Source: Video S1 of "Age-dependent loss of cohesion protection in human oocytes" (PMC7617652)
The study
The authors use super-resolution microscopy of donated human oocytes, with drug treatments and some live imaging, to ask where the cohesin protector shugoshin 2 (SGO2) sits during meiosis, and how this relates to the woman's age and to the links between sister chromatids.

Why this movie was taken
It is a live check on SGO2 localization otherwise studied in fixed oocytes. An oocyte was injected with mRNA for eGFP-tagged human SGO2 (green); DNA is in red to orange. The file has no detailed caption. From the order in the text it is probably a human oocyte with DNA stained by sir-DNA, but a bovine oocyte with H2B-mCherry is possible. Single panel; probably maximum projections of confocal (Airyscan) stacks. Methods give one stack every 20 min; the printed clock runs from 0 to about 15 h 56 min over 40 frames, about 24.5 min apart on average. Scale bar 20 µm.

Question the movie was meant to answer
Where is tagged SGO2 in the living oocyte relative to the DNA, and does this change over time during meiosis?

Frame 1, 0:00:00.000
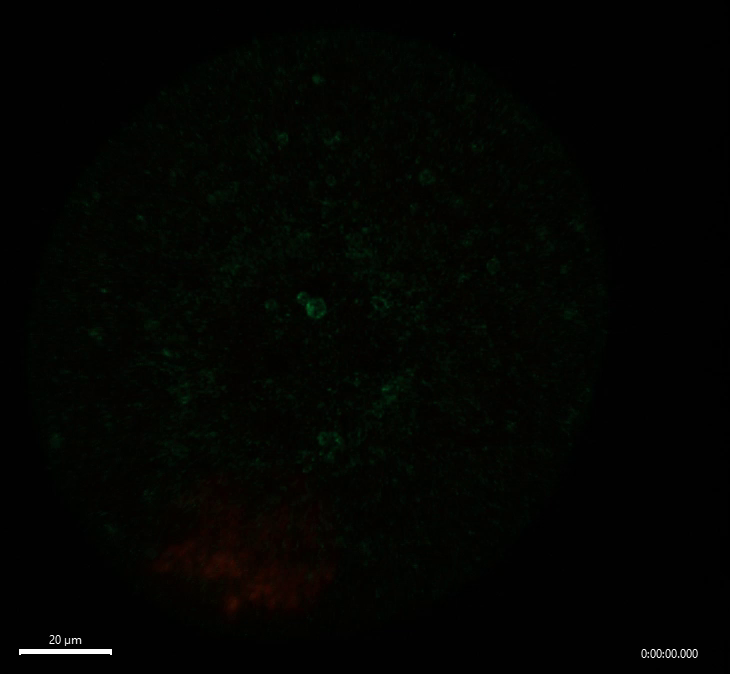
An oocyte about 120 µm across is being filmed during meiosis, the division in which it must discard half its chromosomes without losing any by mistake. Cohesin rings hold sister chromatids together. In meiosis I, separase cuts cohesin along the arms so that homologues can part, while shugoshin 2 (SGO2), known from other work to recruit the phosphatase PP2A, keeps centromeric cohesin uncleavable so that sisters stay paired until meiosis II. Much of that cohesin is thought to date from before birth, which makes its protection important as a woman ages. The injected mRNA makes the oocyte translate eGFP-SGO2, so the movie can test where the protein settles relative to DNA.

At this point the oocyte shows no SGO2 enriched on its chromosomes. The faint eGFP-channel signal lies in cytoplasmic granules and ring-like vesicles a few micrometres wide, probably in part autofluorescence, and little tagged protein may have been made yet. The DNA signal sits near the cortex but spreads over some 40 µm, too broad for a compact chromosome group and probably out of focus, so neither individual chromosomes nor the meiotic stage can be read. The absence of SGO2 foci could therefore reflect low expression or chromosomes lying outside the sharp imaging volume.

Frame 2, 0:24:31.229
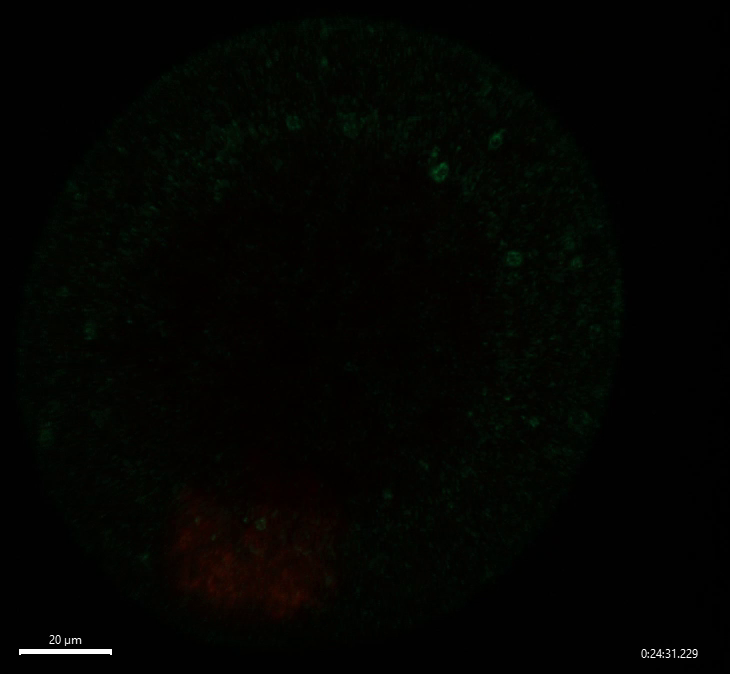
The oocyte has still not visibly loaded SGO2 onto its DNA, 24 minutes on. A few small rings and specks of eGFP-channel signal now overlie the DNA region, but the clearest has the hollow outline of the cytoplasmic vesicles seen elsewhere. They are therefore more likely vesicles in front of or behind the DNA than centromeres, where SGO2 would be expected as compact, paired foci.

Granules and vesicles now appear mainly in a broad outer zone, leaving the centre dim. Organelles do relocate as oocytes mature, but the oocyte's outline has also widened by several micrometres, which fits a stack now taken nearer the equator, with light lost through the thick centre.

The DNA signal stays by the same stretch of cortex, now patchier and about 35 µm across. That is still too broad for one meiotic chromosome group, so it may include blur from a polar body or an attached follicle cell. The meiotic stage remains unreadable.

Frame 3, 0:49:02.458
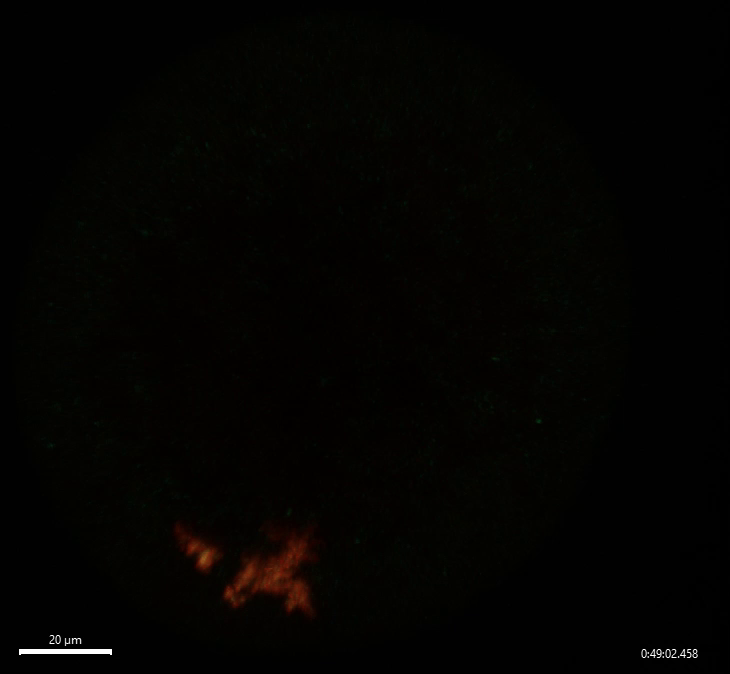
The oocyte's DNA can now be read as condensed chromosomes just inside the cortex: an irregular, branched mass about 20 µm across and a separate cluster about 10 µm long, a few micrometres away. The chromosomes do not form a single plate, so this best fits prometaphase, with chromosomes still being captured and gathered. In human oocytes, spindle assembly is known to take many hours and often passes through unstable multipolar forms. The smaller group could be chromosomes not yet gathered, though a polar body overlapping in projection would look similar.

The sharpening probably owes more to focus than to condensation, because the cytoplasmic vesicles faded at the same time. The earlier broad signal was therefore mostly blurred oocyte chromosomes, making an attached follicle cell unlikely.

SGO2 still forms no clear foci on the chromosomes. The brightest spots follow the densest DNA, and eGFP signal is faint everywhere, so little tagged protein may have been made yet.

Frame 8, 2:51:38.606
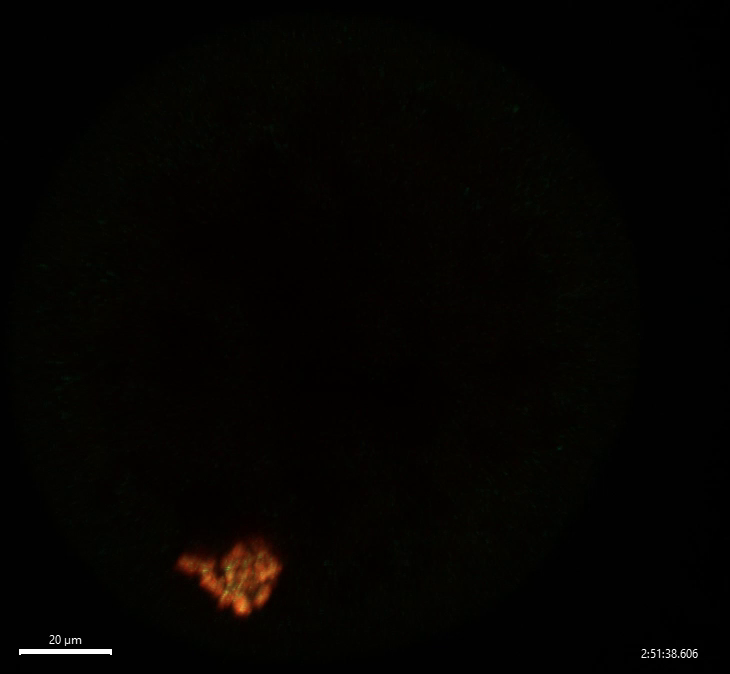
The oocyte is gathering its chromosomes into one group, and SGO2 now marks them. The main mass draws in its branches first, becoming a rounded cluster of distinguishable rods about 17 µm across. The smaller cluster does not approach steadily: the whole set shrinks from about 30 to 22 µm by 1:38, widens again to about 27 µm by 2:27 as the cluster moves away, then closes to about 22 µm when the cluster meets the main mass in the last 25 minutes. Microtubules, unlabelled here, probably pull the chromosomes back and forth as the spindle forms. With no flat plate yet, this still fits prometaphase. The contact makes a polar body less likely, although overlap in projection remains possible.

eGFP-SGO2 first stands out at 1:13, most strongly as one spot on the small cluster, and by 1:38 foci lie on both clusters; some now look like short streaks along or between chromosomes. The cytoplasm stays dim, so the protein is selectively retained on chromatin. Centromeric regions are the likely sites, but without a centromere marker this is unproven. Its appearance probably combines continued translation with sharper focus, so it does not date when endogenous SGO2 loads.

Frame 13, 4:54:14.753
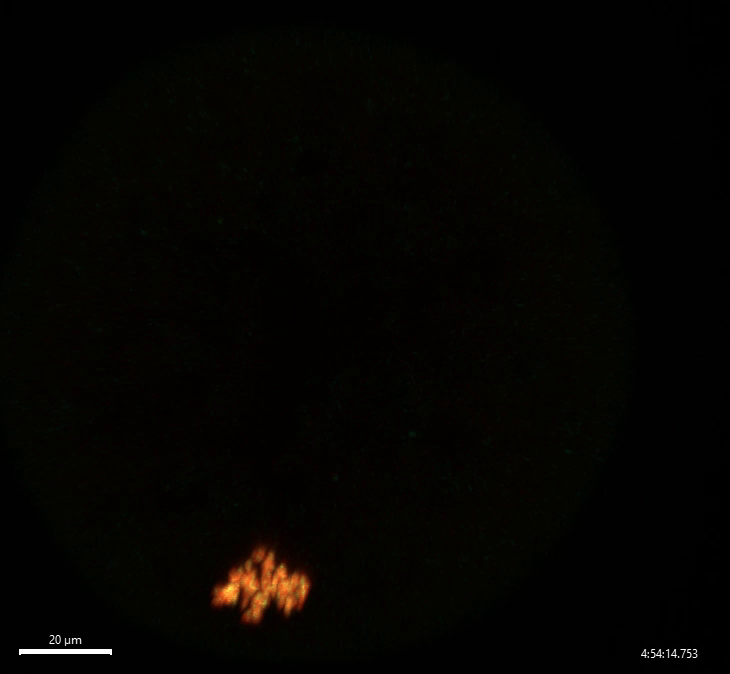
The oocyte is still sorting its chromosomes, in a reversible way that fits prolonged prometaphase. The small cluster that seemed to have joined separates again, leaving a clear gap of about 2 µm at 3:40, then merges by 4:05, so my earlier "joining" was temporary contact or overlap in projection. Another chromosome briefly projects from the mass at 4:05 before the set rounds up. Such excursions suggest unstable attachments or a spindle still remodelling.

By 4:54 many rods, probably paired homologues, lie roughly parallel, with their long axes pointing toward the nearby cortex. This suggests that opposing microtubules are beginning to stretch them along a shared spindle axis, although the set still measures about 20 by 15 µm and forms no tight plate.

SGO2 stays on the chromosomes throughout but weakens. eGFP signal clearly beyond what the DNA stain contributes covers about a quarter of the chromosome area at 3:16–3:40 and about a seventh by 4:54, while the cytoplasmic signal does not fall. This is therefore not a general imaging dip. Partial release, redistribution or photobleaching of eGFP on the chromosomes could each explain it.

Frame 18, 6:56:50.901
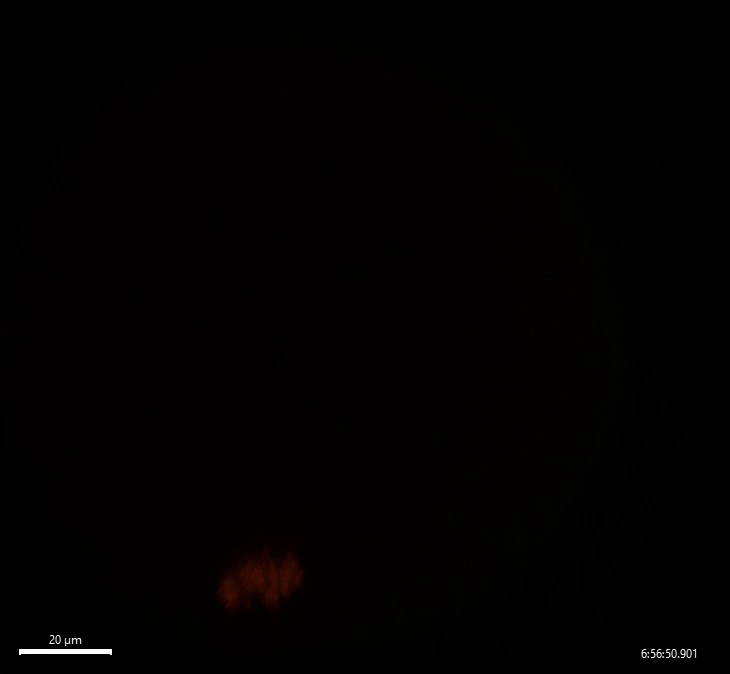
The oocyte is bringing its chromosomes into alignment, moving from scattered prometaphase toward a metaphase-like plate. At 5:18 the rods still lie obliquely in a set about 16 µm deep along the presumed spindle axis. By 6:07–6:32 they stand side by side in a band about 20 µm wide and 10–12 µm deep, roughly parallel to the nearby cortex. Opposing microtubule pulls on paired homologues probably drive this, as my earlier reading of a shared spindle axis predicted. The plate is not yet tight: a chromosome projects toward the cortex at 6:32. An axis facing the cortex would suit expulsion of a small polar body, but no separation has begun.

SGO2 foci remain on the rods through 6:32 but keep fading, to about a quarter of their extent at 3:16–3:40, although DNA and cytoplasmic signals stay bright. The tagged protein on chromatin thus appears to decline as homologues come under tension, but photobleaching could do the same and the movie does not link the two. By 6:56 its signal is undetectable, but the DNA also dims and blurs abruptly. This points to lost focus or illumination, so sudden SGO2 release cannot be inferred.

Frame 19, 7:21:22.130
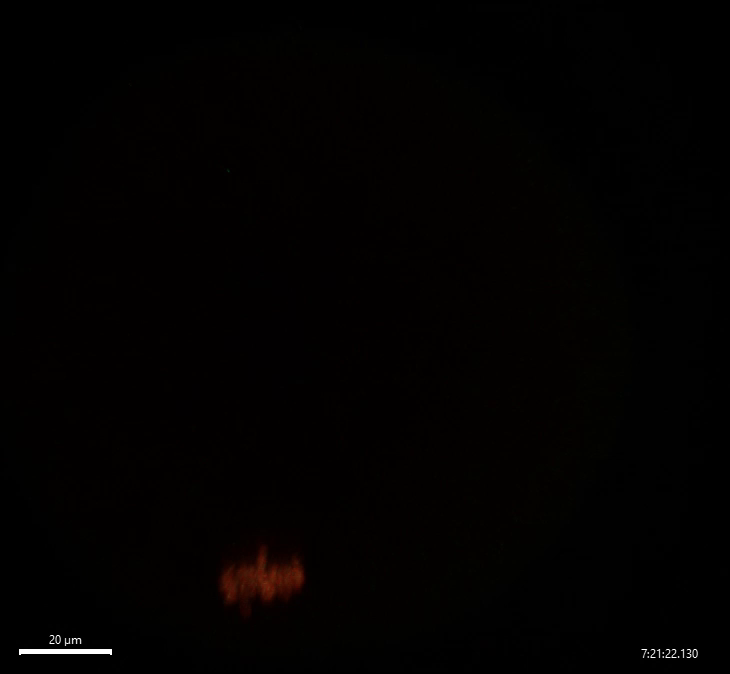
The oocyte keeps its chromosomes in a metaphase-like plate, though alignment remains incomplete. The main band is about 18 µm wide and still about 8 µm deep along the presumed spindle axis, so it has not measurably flattened since 6:56, but it now lies more nearly parallel to the cortex and its edges are sharper. Two chromosomes or chromosome ends protrude about 3–4 µm, one toward the oocyte interior and a dimmer one toward the cortex. They lie at different points along the plate, so they are more likely separate outliers than one homologue pair stretched across it. They could be chromosomes oscillating under unequal microtubule pull, or long paired homologues under tension. With no gap splitting the band, anaphase has not begun.

SGO2 cannot be distinguished on the chromosomes: the weak eGFP-channel signal there is no more than the DNA stain itself would contribute. Because DNA and cytoplasm are also still dim, this does not show that SGO2 has left chromatin.

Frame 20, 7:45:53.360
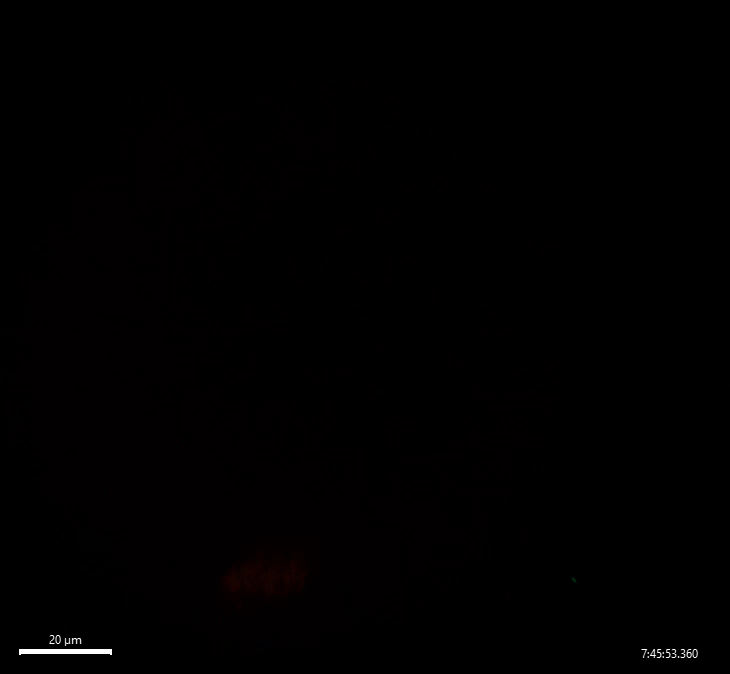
The oocyte appears to be holding its chromosomes at the metaphase-like plate. The band keeps its position near the cortex, its width of about 18 µm and its depth of roughly 9 µm, and rods are still faintly visible side by side across it. No gap divides the band, so homologues have not visibly begun to part. That fits attachments still being balanced before separase is activated, although the movie does not report checkpoint activity.

Faint DNA remains on both the interior and cortical sides of the band, where the two protrusions lay. Both look weaker, but the whole DNA signal has dropped sharply, so this cannot be read as the outliers joining the plate.

SGO2 is undetectable on the chromosomes. As at 6:56, it disappears together with most of the DNA signal, so an imaging dip is likelier than release from chromatin, and this frame cannot show whether centromeric cohesin is still protected.

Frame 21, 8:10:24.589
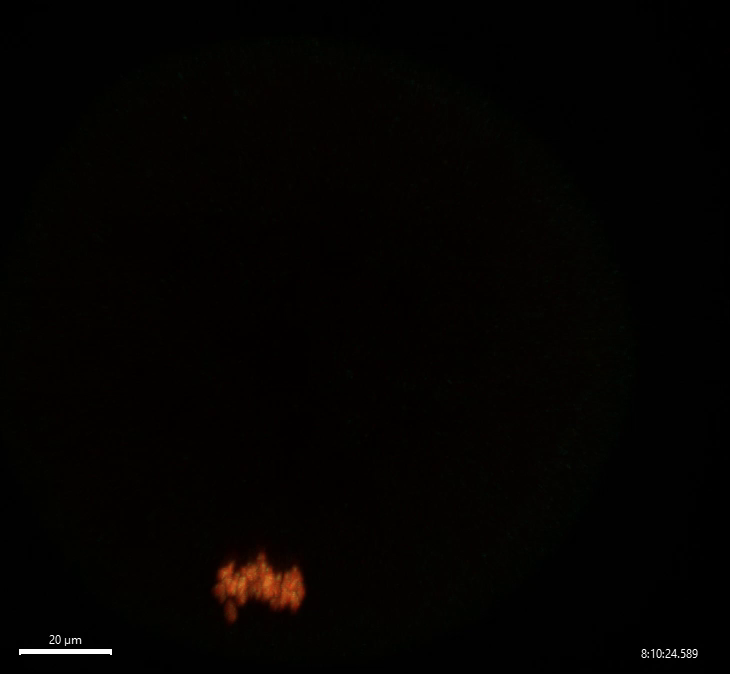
The oocyte still holds most of its chromosomes at the metaphase-like plate, but at least one has not aligned. Rods, probably paired homologues, stand side by side with their long axes pointing toward the cortex, in an uneven band about 19 µm wide and mostly 8–10 µm deep. No gap runs along it, so homologues have not separated. At one end a compact body about 4 µm long hangs on the cortical side, almost detached. The faint DNA at that spot in the last frame makes it probably the same outlier seen at 7:21, which weakens the idea of a stretched homologue pair. It could be a pair held nearer one pole by unbalanced attachments, or a single unpaired chromosome. The mid-plate projection toward the interior also persists.

SGO2 is at most a trace: only a few faint specks along the rods exceed the DNA stain's own contribution, far fewer than at 6:32. The DNA and cytoplasmic signals have recovered only partly, so some of that drop is imaging, and how much SGO2 has really left the chromosomes cannot be judged. The outlier is too dim to compare with the plate.

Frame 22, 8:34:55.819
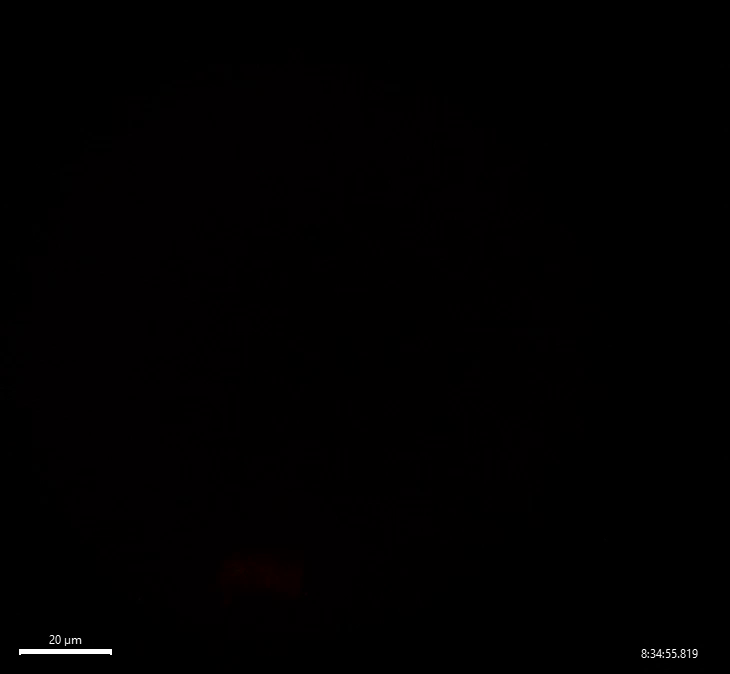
The oocyte shows no sign of leaving its metaphase-like state. Its chromosomes still form one band by the cortex, about 18 µm wide and 9 µm deep as before, with no gap along it, so homologues have not visibly parted. A faint extension on the cortical side, at the same end as the unaligned chromosome, suggests that this outlier has not joined the plate. If so, it has stayed off the plate for over an hour since 7:21, which fits a persistent attachment problem better than a brief oscillation, though the signal is too weak to be sure.

SGO2 is undetectable, but nearly all the DNA and cytoplasmic signal has gone too. As at 6:56 and 7:45, this is most likely an imaging dip, so it says nothing about SGO2 release or cohesin protection.

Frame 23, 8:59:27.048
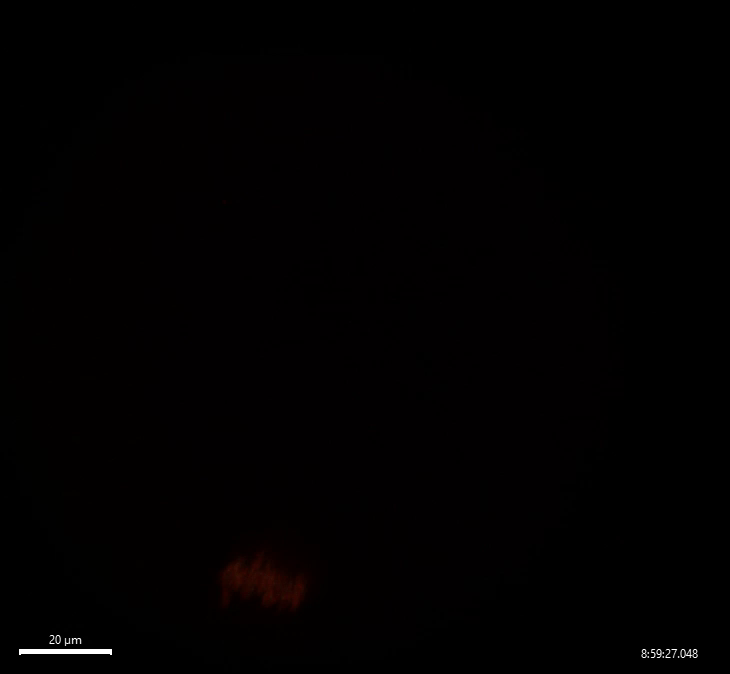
The oocyte remains in its metaphase-like state, with its paired homologues apparently held under tension across the plate. Many rods, each several micrometres long, lie side by side with their long axes toward the cortex, giving the band ragged edges. It is still about 18 µm wide and mostly 8–10 µm deep, with no continuous gap, so homologues have not parted. The rods look longer than in the last frame, but their DNA signal has also partly recovered, so real stretching cannot be claimed.

The outlier at the band's end now looks like a 3–4 µm cortical extension joined to the neighbouring rods. It may be moving toward the plate, or be one end of a stretched homologue pair, which I may have discounted too firmly. The interior mid-plate projection also persists.

SGO2 is not detectable above what the DNA stain itself contributes. DNA is still far dimmer than at 8:10 and the cytoplasmic eGFP signal is absent, so this neither shows release from chromatin nor argues against it.

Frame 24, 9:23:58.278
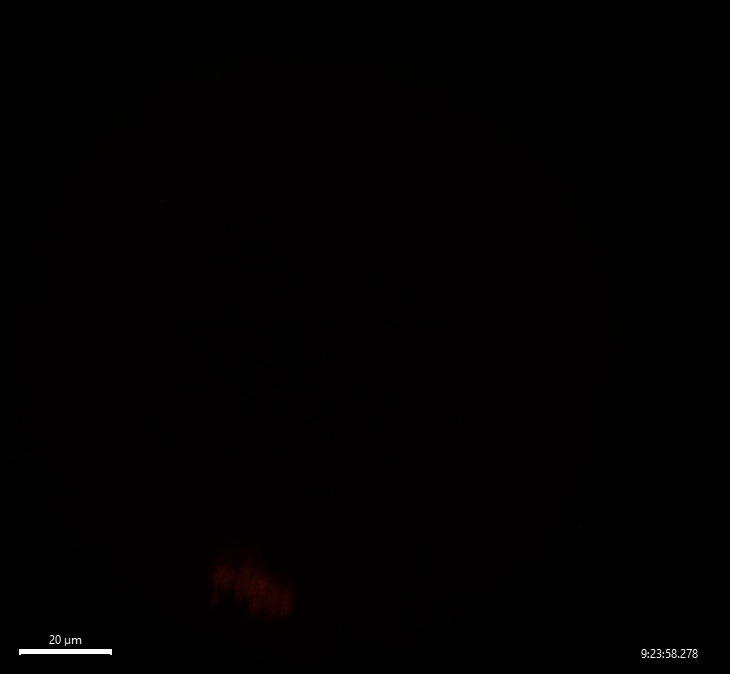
The oocyte still holds its paired homologues in a metaphase-like arrangement, without visible anaphase. The rods stand side by side with their long axes roughly toward the cortex, in a band still about 18 µm wide and 9 µm deep. A dim cleft now sets a small group at one end apart from the rest, but it runs between neighbouring rods rather than along the plate, so it does not mark homologues parting. It could be uneven packing of chromosomes, exaggerated by the weaker DNA signal.

The same end group keeps its cortical extension of about 4 µm. Its persistence favours a chromosome, or a stretched pair, that is still not fully aligned. The band has shifted by about 2–3 µm and tilted by roughly 10–15°; spindle rotation could do this, but so could drift or rolling of the whole oocyte.

SGO2 is undetectable. DNA has dimmed too, so release from chromatin cannot be inferred.

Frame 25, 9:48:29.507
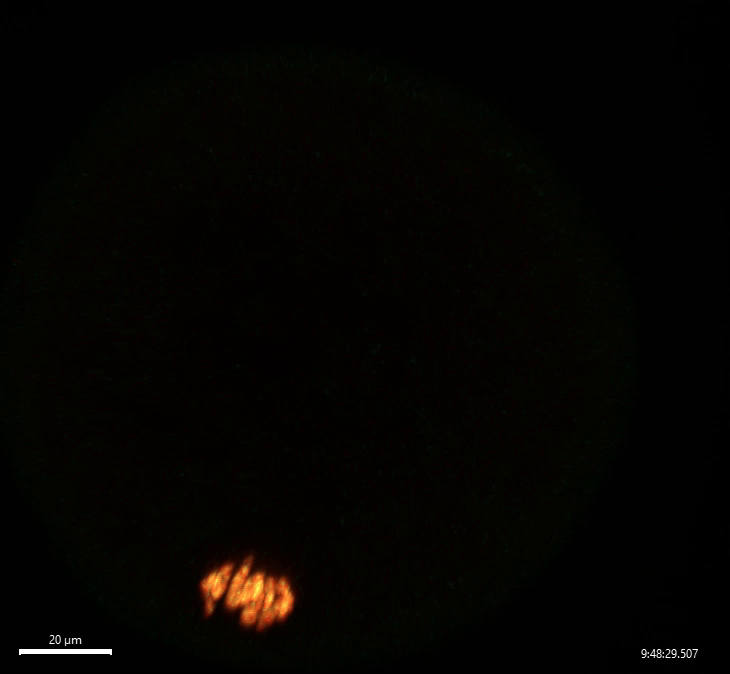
The oocyte still holds its homologues together, and their pairs now look strongly stretched along the spindle axis. With DNA signal restored, individual rods up to about 8–10 µm long lie side by side, and no gap runs along the plate, so anaphase has not begun. The cleft beside the end group persists between parallel rods, confirming uneven spacing rather than homologue separation.

At that end, the cortical extension meets an interior-pointing rod in an outward bend, and rods at the opposite end also bow outward. Bivalents at the spindle's edges, pulled toward two converging poles, would take this shape. The supposed outlier is therefore now more likely part of a stretched pair than a lone chromosome, correcting my 8:10 preference. The mid-plate rod still projects about 3 µm inward, so alignment remains uneven.

SGO2 is only faint specks within the rods. DNA is as bright as at any earlier time and the cytoplasmic eGFP signal is back near its 6:32 level, yet eGFP beyond the DNA stain's contribution covers roughly a fifth of the area it did at 3:16–3:40. The tagged protein on chromatin has therefore probably declined through metaphase I. Release, spreading and photobleaching remain possible causes, and overlap with bright DNA prevents assigning the rest to centromeres.

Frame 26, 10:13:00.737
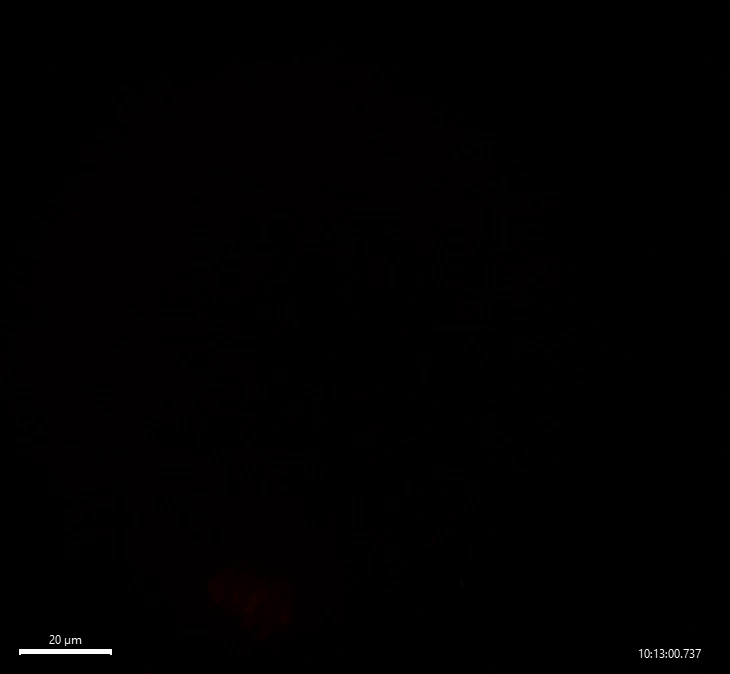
The oocyte has probably not left its metaphase-like state, but this frame can test that only coarsely. Its chromosomes still form a single slanting band about 19 µm wide beside the same stretch of cortex, with no sign of two DNA masses moving apart, so a wide anaphase separation can be excluded. A narrow gap, as homologues first part, could go unseen because almost all the DNA signal has dropped out.

The stretched rods, the mid-plate projection and the cortical extension can no longer be resolved clearly, so their absence does not show that the bivalents relaxed or finished aligning. The band has moved by no more than about 1 µm, so the spindle has kept its distance from the cortex.

SGO2 is undetectable, together with the DNA and cytoplasmic signal. As in the earlier dips, this points to imaging loss rather than a sudden departure of SGO2 from chromatin.

